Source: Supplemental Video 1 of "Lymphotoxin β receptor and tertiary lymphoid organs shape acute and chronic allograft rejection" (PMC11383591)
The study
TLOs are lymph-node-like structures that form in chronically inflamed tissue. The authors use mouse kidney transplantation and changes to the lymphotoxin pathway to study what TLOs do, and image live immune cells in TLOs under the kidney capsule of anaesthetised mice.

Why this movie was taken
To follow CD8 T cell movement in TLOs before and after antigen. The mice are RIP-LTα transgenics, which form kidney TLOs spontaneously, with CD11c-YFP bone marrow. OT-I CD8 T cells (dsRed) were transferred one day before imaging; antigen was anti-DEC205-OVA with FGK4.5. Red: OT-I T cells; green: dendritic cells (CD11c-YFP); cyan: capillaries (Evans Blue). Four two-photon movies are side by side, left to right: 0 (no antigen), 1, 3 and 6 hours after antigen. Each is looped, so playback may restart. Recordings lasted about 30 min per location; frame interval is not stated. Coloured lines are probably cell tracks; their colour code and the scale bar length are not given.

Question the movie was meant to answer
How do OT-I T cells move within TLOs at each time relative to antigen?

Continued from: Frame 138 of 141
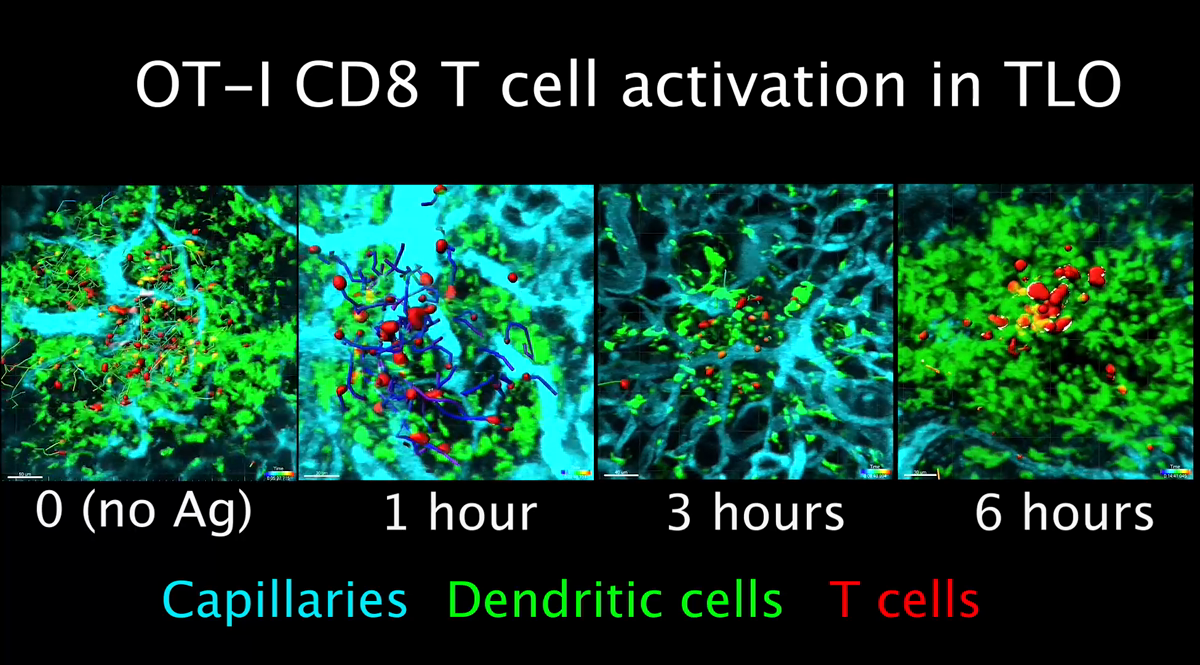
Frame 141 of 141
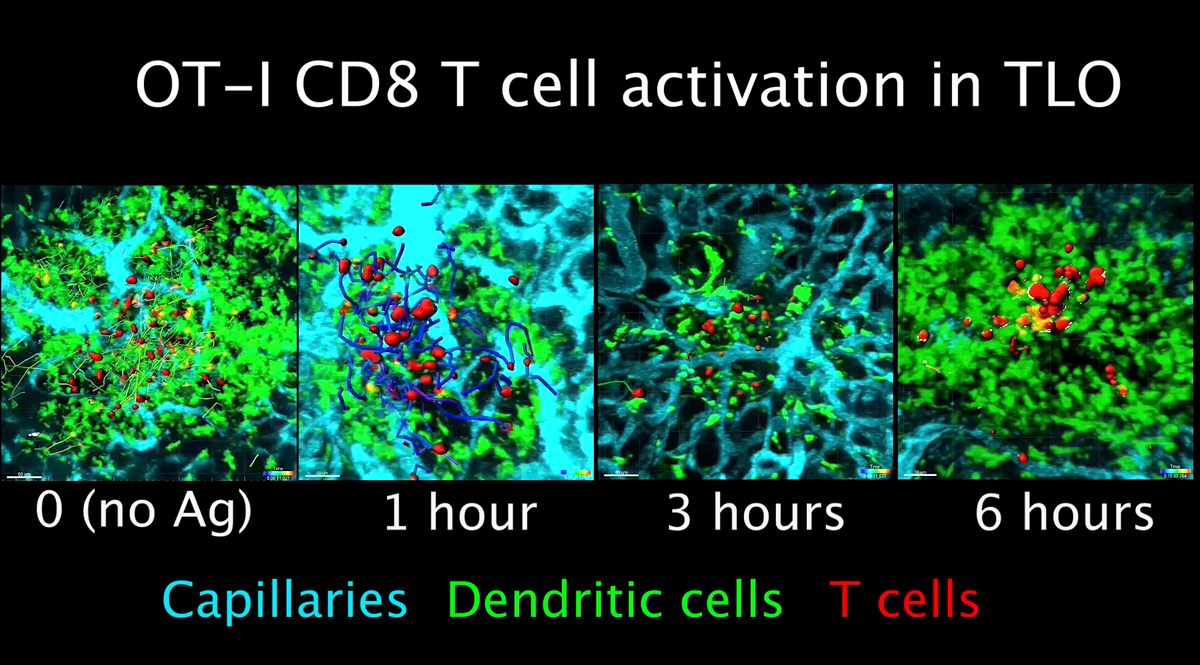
OT-I cells end the movie as they began: scanning the TLO without antigen and at 1 h, mostly restrained at 3 h and held at 6 h. The first three panels are replaying, so they add no independent support. Without antigen, cells spread through the lower dendritic cell field, some elongated like crawling T cells, though their outlines change sharply between frames and may partly reflect detection. At 1 h tracks keep lengthening, and one on the right now loops back on itself, as expected for a cell searching by turning.

At 3 h the outlying cell moves a little further inward at the end of a short track while central cells shift slightly. The 6 h panel alone is ending its first and only pass, at about 15 min: its main group barely moves, although a few peripheral cells appear or shift.

Across the movie, the sequence fits antigen presentation building over hours until T cell receptor signalling and adhesion probably hold OT-I cells on dendritic cells. The step falls between 1 and 3 h: T cell positions lose almost all overlap within a minute or two at 0 and 1 h, but most of those followed for at least three minutes at 3 and 6 h stay within about a cell's width. Separate sites, unresolved contacts and no visible non-specific T cell control keep the cause an inference.

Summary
These kidney TLOs bring OT-I cells together with CD11c-YFP dendritic cells among blood vessels, as a lymph node does. By the panel clocks, one pass covers about 6.5 min without antigen (loops at frames 37, 72 and 108) and about 15 min at 1 h (loops at 64 and 127) and 3 h (loop at 88); the 6 h panel runs once, for 15 min, without looping. Without antigen, OT-I cells disperse and regroup within the dendritic cell field, and at 1 h they still crawl and turn, tangling tracks over about 100 µm. In both, T cell positions lose almost all overlap within one to two minutes; a few lower-field cells at 1 h run at just over 30 µm/min. At 3 h most central cells hold their places while a minority crawl, some at 20-30 µm/min. At 6 h the main group keeps nearly the same arrangement, tightening slightly early on, with a few peripheral cells shifting. Dendritic cells probably need hours to process ovalbumin and display enough peptide-H-2Kb; T cell receptor signalling and LFA-1 adhesion would then hold the T cells. Contacts and molecular signals are not resolved.

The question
Largely answered for these four sites. OT-I cells patrol without antigen (frames 1-36) and search actively at 1 h (1-63). At 3 h (1-87) and 6 h (1-141) net movement over one minute is typically 1-2 µm, and most cells that could be followed for three minutes or more stayed within 8 µm (7 of 8 at 3 h, 11 of 15 at 6 h). At 0 and 1 h it is several times greater, and underestimated because crowded cells are soon lost. The switch from searching to mostly held thus lies between 1 and 3 h. For comparison, in lymph nodes naive T cells average 12-15 µm/min and below 4 µm/min has been used to define synapse-like arrest [PMC6743022]. The pattern fits antigen-dependent arrest but does not prove it: each time point is one different site, tissue shifts, later loops repeat the same data, few cells are visible at 3 h, and no non-specific T cells appear.

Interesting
First, at 6 h dendritic cells fill a wide field, yet most OT-I cells occupy one patch (frames 1-141). A few dendritic cells may present most antigen, or the patch may be a T cell zone. The clustering is clear, its cause uncertain. Co-transferring polyclonal CD8 T cells and staining for peptide-H-2Kb and CCL21 would separate these.

Second, at 1 h many cells turn repeatedly beneath a large vessel rather than spreading evenly (frames 50-63), while two cells follow nearly the same path one behind the other through the lower field (frames 2-12). Chemokines or stromal strands may confine and guide the search; I am moderately sure of the local turning, less of confinement, because lost detection and erased tracks intervene. Drift-corrected tracking with labelled stroma and CCR7-deficient OT-I cells would test it.

Third, at 3 h held and crawling cells coexist. One cell enters from the edge, crawls about 30 µm, pauses for about two minutes and then runs about 50 µm toward the centre (frames 47-84); another crosses from a ring of dendritic cells toward the group (frames 29-46), while most central cells hardly move. This suggests local retention rather than general loss of motility, though the movers are few. Following many cells from periphery to centre, then blocking MHC I or LFA-1, would show whether contact stops them.

